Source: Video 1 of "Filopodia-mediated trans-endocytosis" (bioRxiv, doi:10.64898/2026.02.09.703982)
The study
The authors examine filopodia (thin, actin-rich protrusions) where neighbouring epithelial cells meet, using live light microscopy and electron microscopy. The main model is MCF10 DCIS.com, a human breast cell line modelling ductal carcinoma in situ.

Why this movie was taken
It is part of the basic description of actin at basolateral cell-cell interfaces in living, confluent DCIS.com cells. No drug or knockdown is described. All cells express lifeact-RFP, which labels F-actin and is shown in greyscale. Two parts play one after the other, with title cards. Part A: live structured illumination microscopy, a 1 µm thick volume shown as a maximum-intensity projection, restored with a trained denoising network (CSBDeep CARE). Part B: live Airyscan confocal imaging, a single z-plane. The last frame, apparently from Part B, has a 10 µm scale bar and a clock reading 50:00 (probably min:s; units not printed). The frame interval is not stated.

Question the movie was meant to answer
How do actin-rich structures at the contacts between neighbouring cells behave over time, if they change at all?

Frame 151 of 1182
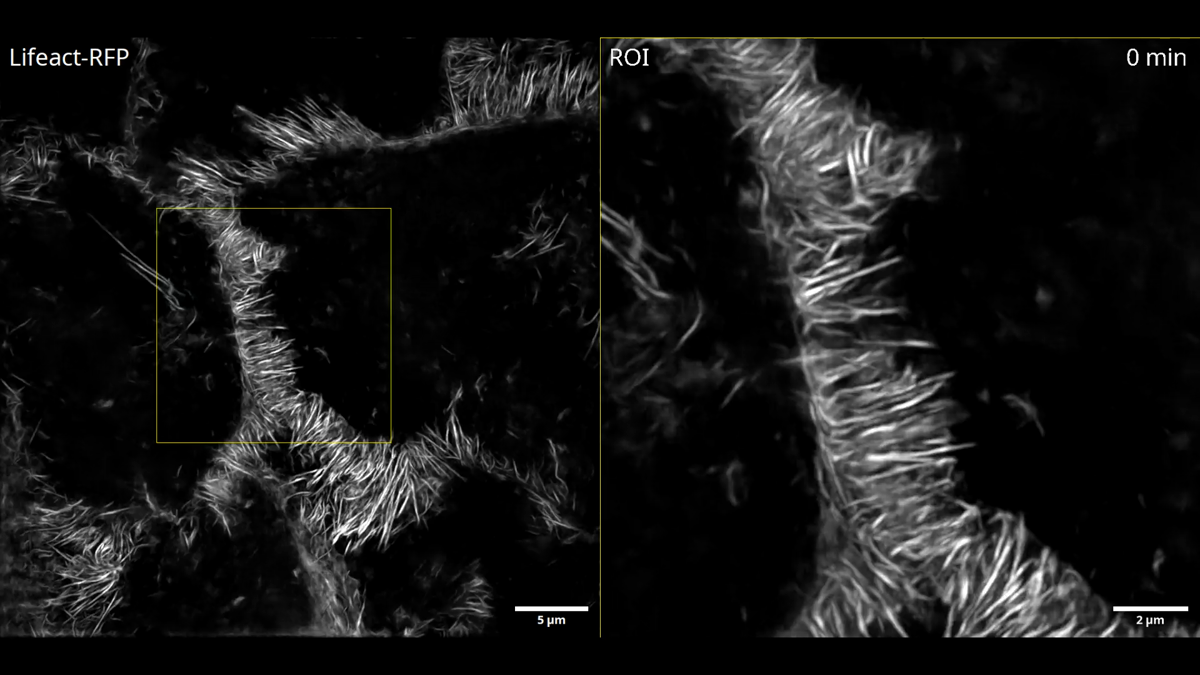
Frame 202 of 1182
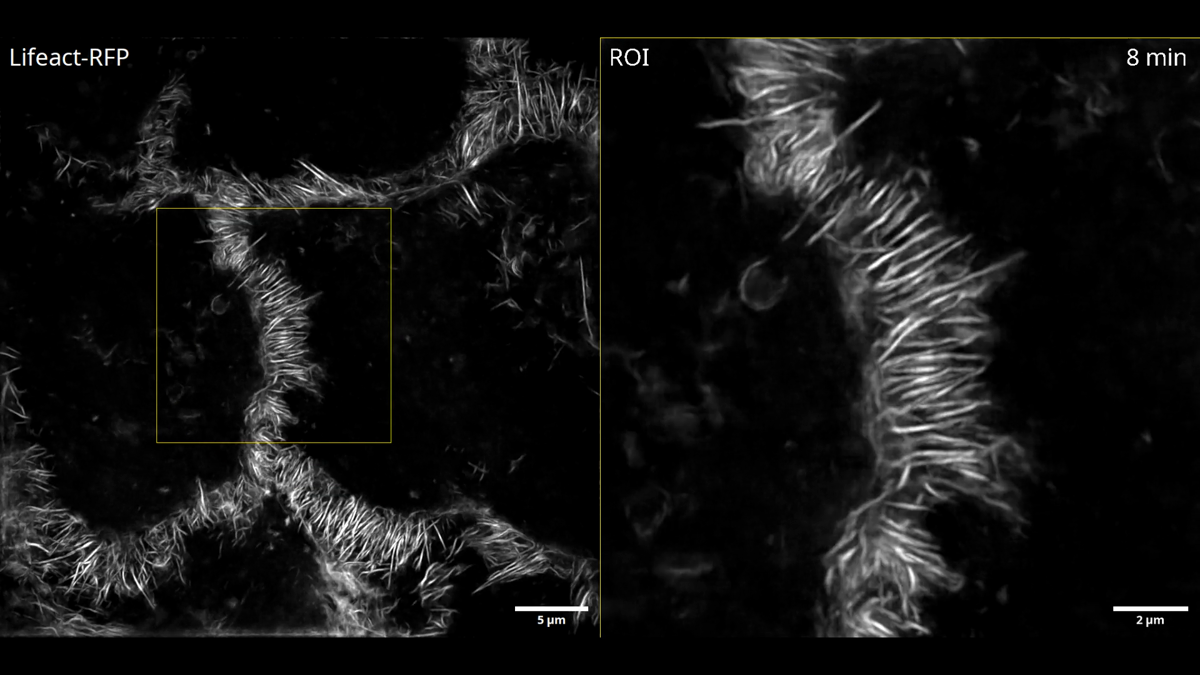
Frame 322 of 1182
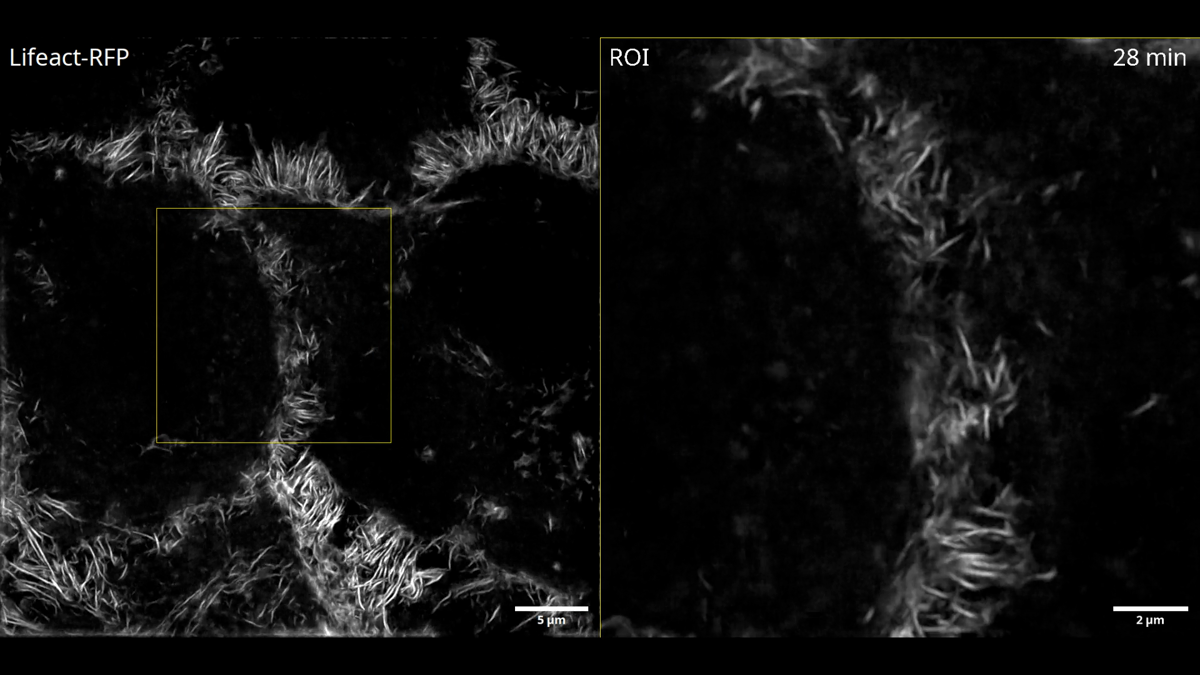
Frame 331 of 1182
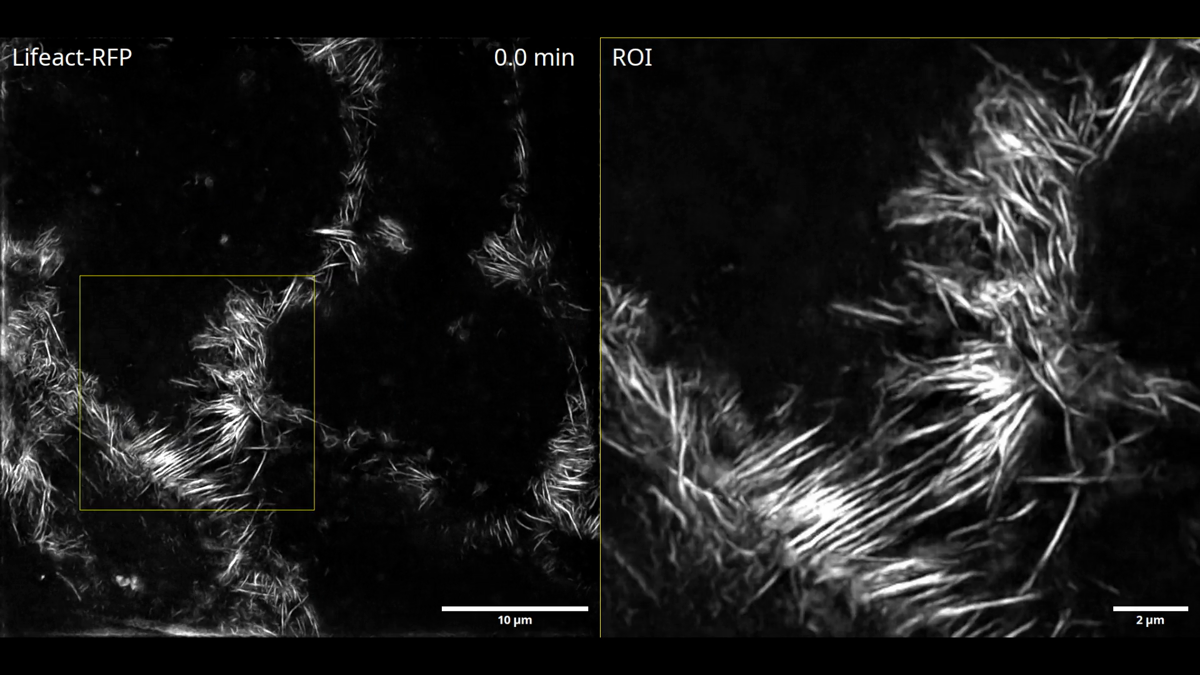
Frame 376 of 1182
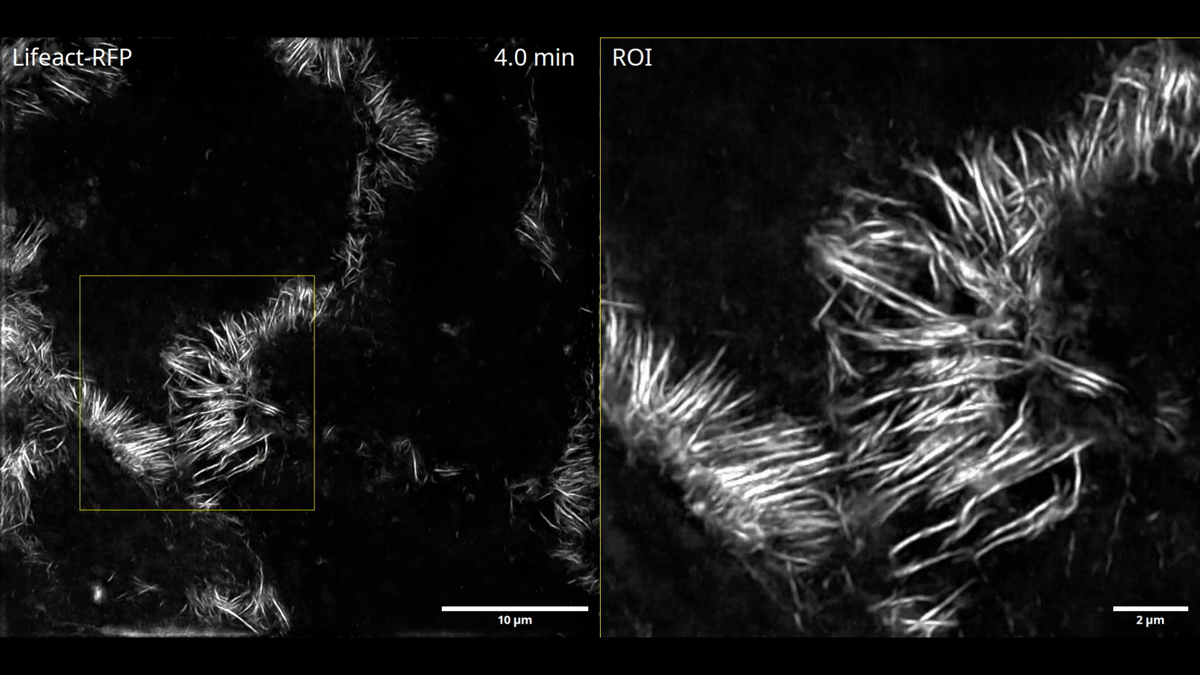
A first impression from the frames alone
A basolateral contact is a crosswise carpet of filopodia-like bundles that outlasts its own members. Seen: dense rows of bundles about 2-4 µm long stand roughly perpendicular to the border, and few bundles can be matched between views 1-2 min apart, although the row usually persists for many minutes. Known: classical views of lateral epithelial contacts emphasise cortical belts and junctional cables, and transient zippers during contact formation. Inference: in an already confluent layer, these cells may maintain a steady-state filopodial interface as a normal part of the contact and not only as a stage in making one.

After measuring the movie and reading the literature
Filopodia rows between cells constantly change their members
In two of two fields, rows of thin actin fingers between neighbouring breast cells stay recognisable for many minutes while their detailed pattern is mostly lost within a few minutes, but both rows also shift and shrink, and the paper already reports this restlessness.

Borders between confluent DCIS.com cells carry dense rows of actin-rich fingers. The first reader proposed that each row is a crosswise carpet which outlasts its members, perhaps as a steady state of a finished contact.

Missing first: no single-bundle lifetime could be measured, row and members were not compared on one spatial scale, the Airyscan measurement failed, and no quiescent layer was available.

The carpet is present in 2 of 2 SIM fields. Median angle to the border is 67 degrees, with about 60% of pixels beyond 60 degrees against 33% at random. Order varies: field 1 becomes disordered late, and field 2 is not crosswise in its first 1.5 min.

The fine pattern changes quickly. There are only 30 and 41 true time points, 1 and 0.5 min apart. Allowing small patches to move and turn, the best match at 1 min is 0.52, against 0.47 for unrelated times and 0.78-0.79 for the same frame turned 20 degrees and degraded. It nears the unrelated level by 4-8 min. In field 2 the share of well-matched patches at 1 min (30%) is only modestly above its null (19%). Three long bundles in field 1 seem to last at least 3 min. The score cannot separate retraction from tilting out of the slab.

The row's outline lasts longer but is not stationary: correlation is 0.49 after 16 min in field 1 and 0.32 after 8 min in field 2. Band area falls from 64 to 35 and from 83 to 62 µm2. Field 1 shows breaks; in field 2 two carpets move apart. Brightness cannot decide, as the display appears normalised.

In Video 5, with one-sided labelling, one filopodium about 5 µm long shortens and is nearly gone within about 3 min: one event, in one plane. FIB-SEM and EM show membrane-bounded fingers, so cortical folds do not explain the monolayer.

The paper already describes rapid protrusion, bending and retraction, filopodia continuously remodelling the contact zone, PACSIN2 sheaths with a median lifetime of about 30 s, and similar filopodia density in MCF10A. It sets this in collective migration and transient gaps. A maintained mature state goes beyond the data, and falling area in both fields speaks against it. Dynamic protrusions at established junctions are known from confluent MDCK layers.

What is left is one number in two fields. Fast volumetric imaging of mosaic layers, migrating and quiescent, would separate maintenance from migration-driven remodelling.

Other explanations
1. Longer-lived bundles that slide, tilt or leave the 1 µm slab. FOR: 3 bundles seem to persist at least 3 min and the borders move. AGAINST: matching with 1.2 µm shift and 40 degrees rotation still approaches null; one retraction with one-sided label. Tilt in z, crossing and larger moves are not excluded. About 25% as the main cause.
2. Artefact of SIM reconstruction or CARE restoration. FOR: network trained on fixed phalloidin images; moving bundles can distort multi-exposure SIM. AGAINST: similar rows in Airyscan, fixed SIM and EM. About 5% for the rows' existence; some share of the low frame-to-frame match cannot be excluded.
3. Cortical folds or sheets. AGAINST: FIB-SEM segmentation shows rod-like protrusions. Some xenograft EM profiles are long parallel folds. About 5% in the monolayer.
4. Framing: not a steady state but migration and opening gaps. FOR: the paper describes filopodia occupying transient gaps in collective migration; field 2 separates, both areas fall. About 60% as the better framing; compatible with the best explanation.

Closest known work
Nearest paper opened besides the source: PMC10173786, Senju et al. 2023 (passages). Same: in confluent MDCK layers, dynamic actin protrusions continue at established junctions and support epithelial integrity. Differs: lamellipodia-like sheets of about 0.8 µm at adherens junctions, Arp2/3 and WAVE-2 dependent. It cites two earlier studies of interdigitated actin microspikes at epithelial junctions.
Source preprint (opened): same rows, same dynamics.
PMC12669973, review 2025 (opened, passages): interdigitation driven by actin polymerisation helps hold junctional membranes together.
PMC8214699, Li et al. 2021 (not opened; title and id from the reference list): by title, interdigitated dynamic protrusions needed for stable cadherin adhesion.
PMC8995095 (abstract only): dynamic lateral protrusions in neuroepithelium, distinguished from filopodia.
PMC7815704 (abstract only): intermittent lamellipodia at endothelial junctions.
LEFT AS NEW: only a number, pattern against outline persistence, in 2 fields of a compressed display movie and not on one spatial scale.

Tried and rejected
Fixed-position and shift-only matching as proof of turnover: insufficient, because a simulated 20-degree turn alone lowers the score to 0.33, near null; replaced by rotation-allowed matching with control. Intensity decay as evidence of loss: the display looks normalised. A first analysis returned no output. Airyscan quantification failed. Several searches found nothing closer.

